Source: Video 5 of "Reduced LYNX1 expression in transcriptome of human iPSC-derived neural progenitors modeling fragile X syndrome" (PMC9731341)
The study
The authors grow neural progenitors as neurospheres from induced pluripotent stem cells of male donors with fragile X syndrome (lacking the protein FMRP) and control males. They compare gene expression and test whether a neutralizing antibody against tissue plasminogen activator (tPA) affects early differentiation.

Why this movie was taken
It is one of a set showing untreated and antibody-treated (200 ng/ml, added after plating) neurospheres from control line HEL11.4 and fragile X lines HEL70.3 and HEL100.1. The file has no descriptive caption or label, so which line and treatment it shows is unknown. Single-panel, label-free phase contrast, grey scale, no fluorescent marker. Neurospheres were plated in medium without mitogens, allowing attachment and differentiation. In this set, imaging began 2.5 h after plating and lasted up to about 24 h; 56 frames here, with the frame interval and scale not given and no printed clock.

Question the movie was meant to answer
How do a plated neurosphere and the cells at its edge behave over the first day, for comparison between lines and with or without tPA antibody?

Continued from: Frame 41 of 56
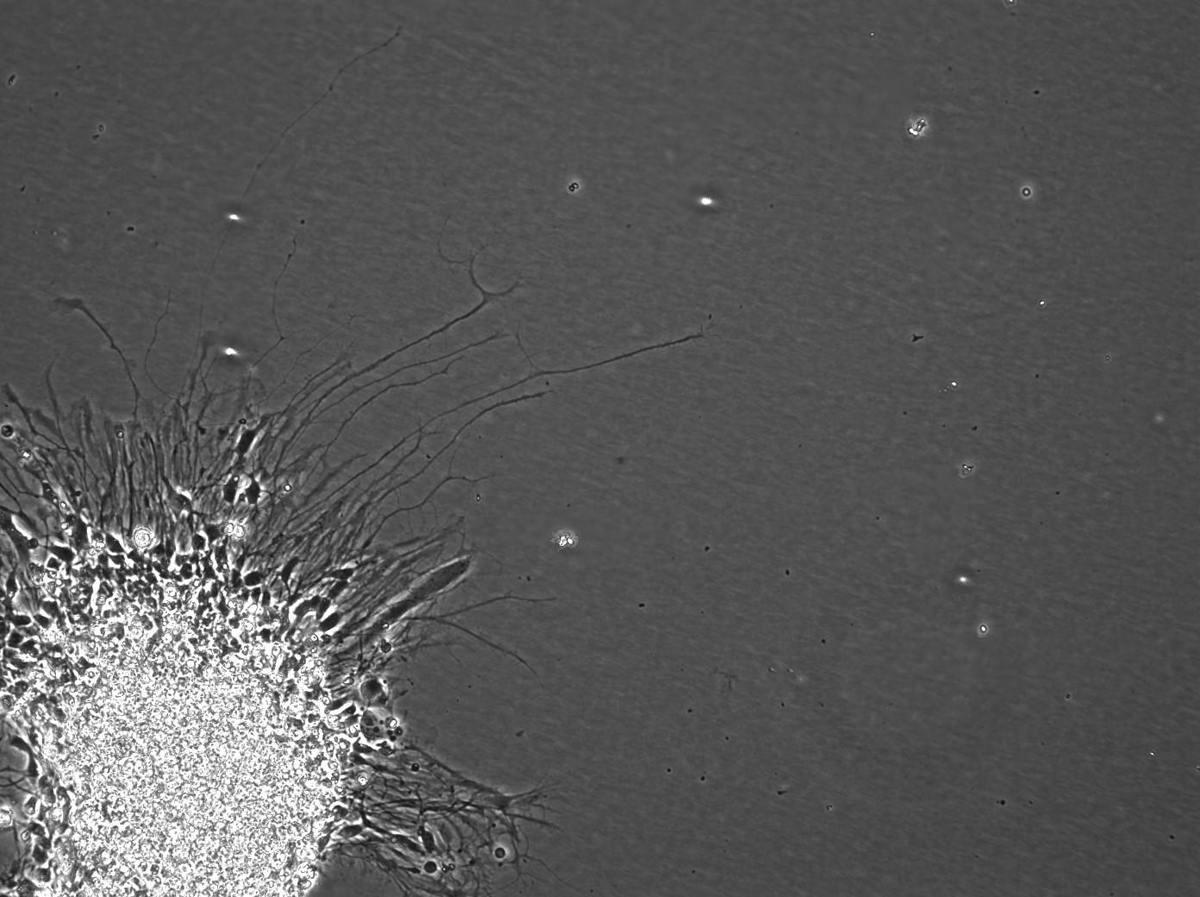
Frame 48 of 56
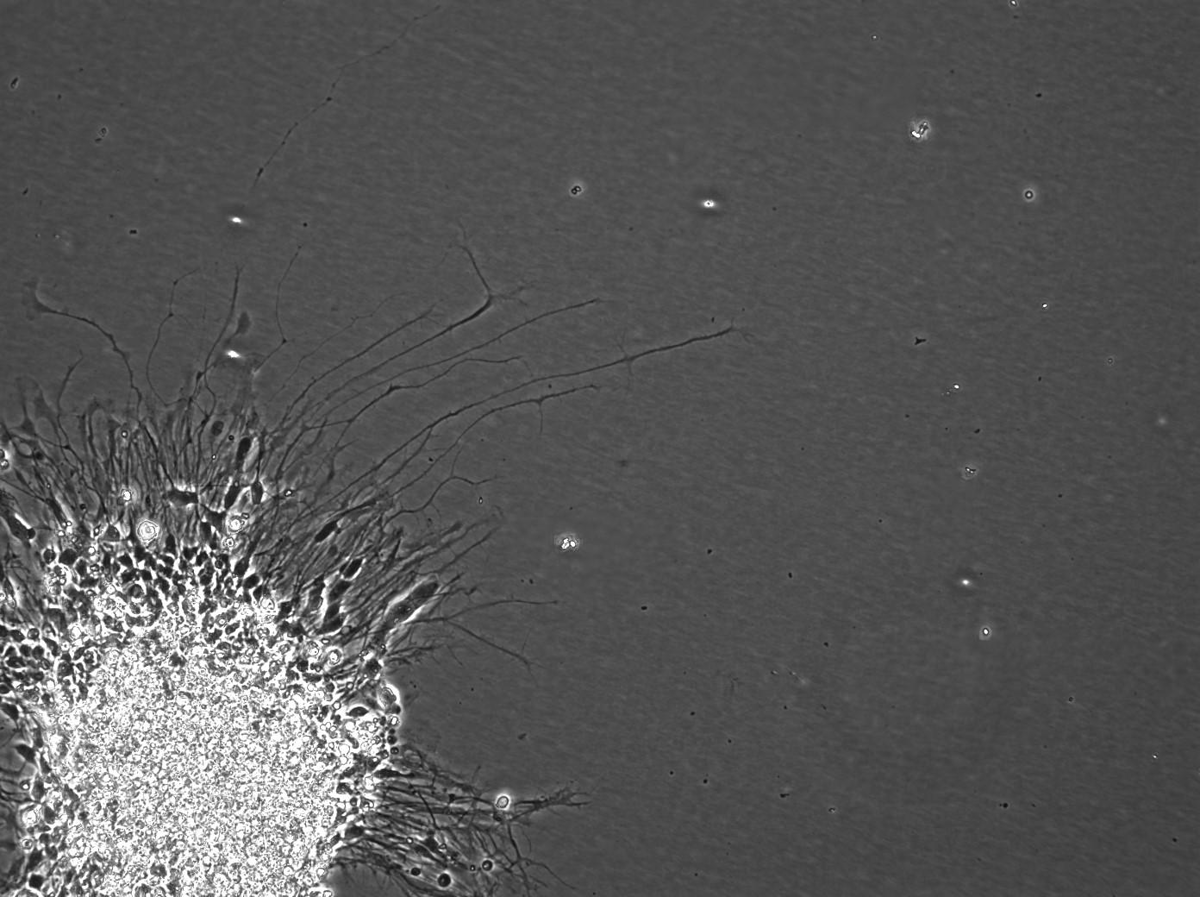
The rim cells are sorting their processes, with some tips advancing while others consolidate or withdraw. The forked process has replaced its curling branches with one straighter main branch beyond the bend, itself now drawn back a little from its greatest length, and keeps a short side branch; unequal adhesion among tips would produce this. Its neighbour has grown fastest, the third long process gained modestly, and the shorter one beside it continued with new side twigs. The longest process carried its regrowth beyond the field. Its distal shaft is still continuous, but local dark swellings have become stronger along it, perhaps stalled cargo or weakened cytoskeleton; nearer the rim I cannot trace it.

Somata are still selective: the dark one at the top is stalled, but a spindle-shaped body has moved out among the flank processes, and the band of resolved bodies behind it has deepened. A small bright, rounded cell has also left the upper core edge and entered the fringe.

The broad flank spindle has shortened and gained a halo, so it is probably contracting and thickening. The granular cells below it now look less distinct, their fate unclear. A newly rounded cell sits among the lower-right processes, without visible daughters, while those processes extend.

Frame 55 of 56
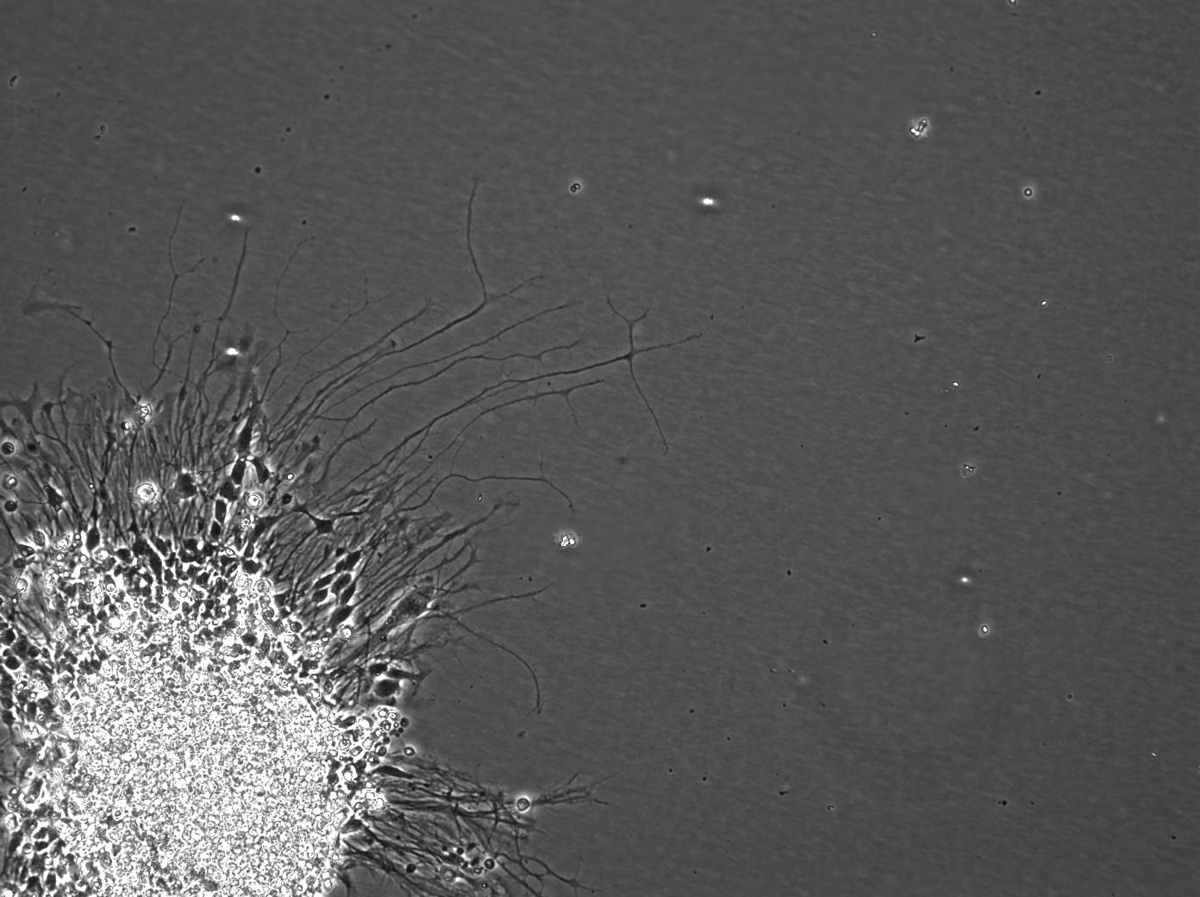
The outgrowth zone is gaining complexity by branching while losing its longest process. That process became a row of dark beads along its whole visible length within a single frame step early in this interval, and the beads have not moved since. So abrupt a change, at the swellings and at new sites together, suggests fragmentation or sudden loss of tension or microtubules rather than orderly retraction; in cultured neurons mechanical stress can bead axons rapidly, partly reversibly (PMC7886671), but here no recovery is seen.

The third long process has drawn its tip back after a brief advance, while tiny side twigs on its shaft have become two long branches, one forked. Collateral growth has thus replaced tip advance. The neighbour that grew fastest before has also withdrawn slightly. The forked process is lengthening its main branch again, and several shorter processes extend.

The anchored somata at the top have lined up radially with little advance, but the small bright, rounded cell has travelled across most of the fringe along the aligned processes, and the large one has begun to move out. They may be gliding on, or carried by, those processes. A spindle-shaped flank body has become multipolar. The broad flank spindle has flattened again, so its contraction was transient. Small rounded bodies have clustered at the core edge below it, consistent with blebbing and death but not proof.

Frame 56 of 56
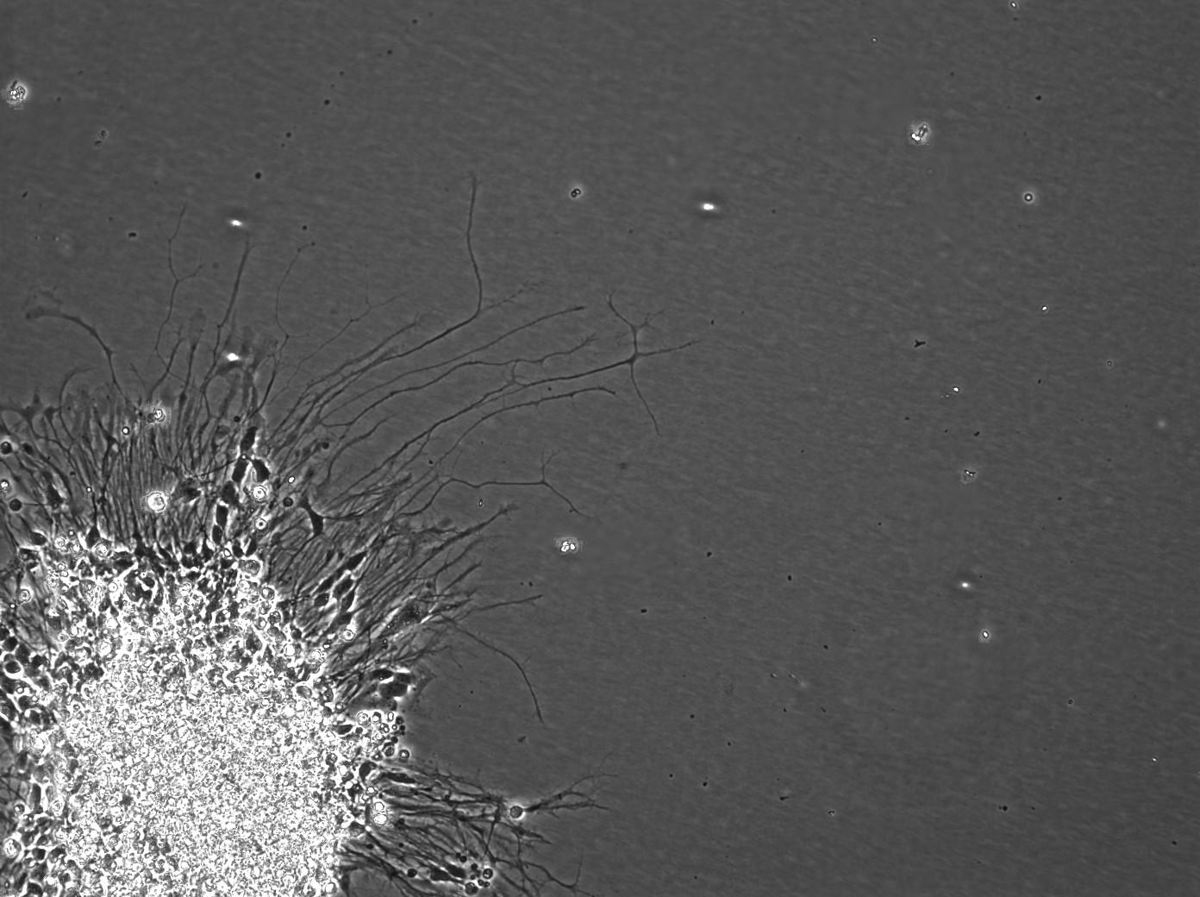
Over this short last step the rim cells keep exchanging process growth at one tip for loss at another. On the branched process that had replaced tip advance with collaterals, the long unforked side branch has drawn back, so that branch is not yet stable. Several neighbours gain a little length, one losing a side twig as it does so, and a process on the upper flank has straightened and advanced at its end while its existing side twig lengthened and forked, probably as its tip renewed adhesion.

The multipolar soma in the flank has swung from lying across the radial array to a bent, more radial posture, suggesting reshaping under pull from competing processes; it makes little net advance. The radial file of somata barely moves, and the large rounded cell at the top still shows no daughters.

The beads along the lost process stay in place in a line, with no clear shaft between them, consistent with stranded fragments. With line and treatment unknown, this remains a description of outgrowth, not evidence about FMRP or tPA.

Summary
A plated neurosphere balances cohesion of its core against traction by its rim cells, probably through cadherin contacts and integrin-linked actomyosin. At frame 1, about 2.5 h after plating if this file follows the set, the sphere had attached and rim cells bore short processes. The frame interval is unknown, so later times are frame numbers. By frame 13 thin processes extended far beyond the fringe, while the sphere had fused with its neighbour below. The core edge loosened into single bodies until about frame 27, then its inner boundary held nearly steady while the outgrowth zone kept widening. The longest process reached deep into open substrate by frame 27, lost over a third of its visible length by frame 31, regrew past its old limit by frame 41 and left the field, then turned into beads between frames 48 and 49. Anchored bodies moved slowly; the leading one crept outward to frame 41 and stalled. Late on, a small rounded cell crossed most of the fringe. Other processes forked, withdrew or sprouted side branches. The core stayed thick throughout. The processes look neurite-like, but without markers radial glia-like processes remain possible.

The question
The movie answers this partly. It clearly shows one sphere's behaviour: attachment and sparse, uneven protrusion (frame 1), rapid process outgrowth with loosening of the edge (to frame 27), retraction, regrowth and forking (frames 28 to 48), and collateral branching with loss of one process (frames 48 to 56). Processes went much farther than cell bodies throughout, and no cell was seen to migrate free onto the open substrate. It cannot answer the comparison. The line and antibody treatment are unknown, the set's other five movies carry no label either and vary widely in process length and in how many cells migrate free, and scale and interval are missing, so no speeds can be given. The left and lower edges lie outside the field, and fusion with the second sphere alters the outgrowth geometry. Nothing here supports or opposes an effect of FMRP or tPA.

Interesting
First, the longest process recovered from one setback but not the next. It retracted and regrew from a surviving shaft (frames 28 to 41), then beaded along its whole visible length in one frame step (48 to 49), and the beads stayed fixed. Swellings had strengthened just before. This could mean axon-like fragmentation or a sudden mechanical break; mechanical stress beads cultured axons rapidly (PMC7886671). I am confident of both events, less of mechanism. Live tubulin, calcium and membrane labels, with calpain or SARM1 inhibition, would test it.

Second, a leading process changed from tip advance to collateral branching (frames 48 to 56), and one branch soon drew back. A stalled tip might release branching along the shaft, but twigs appeared about when the tip stopped, so the order is not settled. The switch is clear, but in one process. Tracking many processes with actin and microtubule reporters would test the link.

Third, neighbouring spheres fused early (frames 4 to 13) after processes bridged the gap. Pull along the bridge may assist fusion, though spreading alone could suffice, and the second sphere's first retreat came before the bridge. Fusion is certain, its cause is not. Laser cutting of bridges, myosin inhibition and varied spacing would separate them.

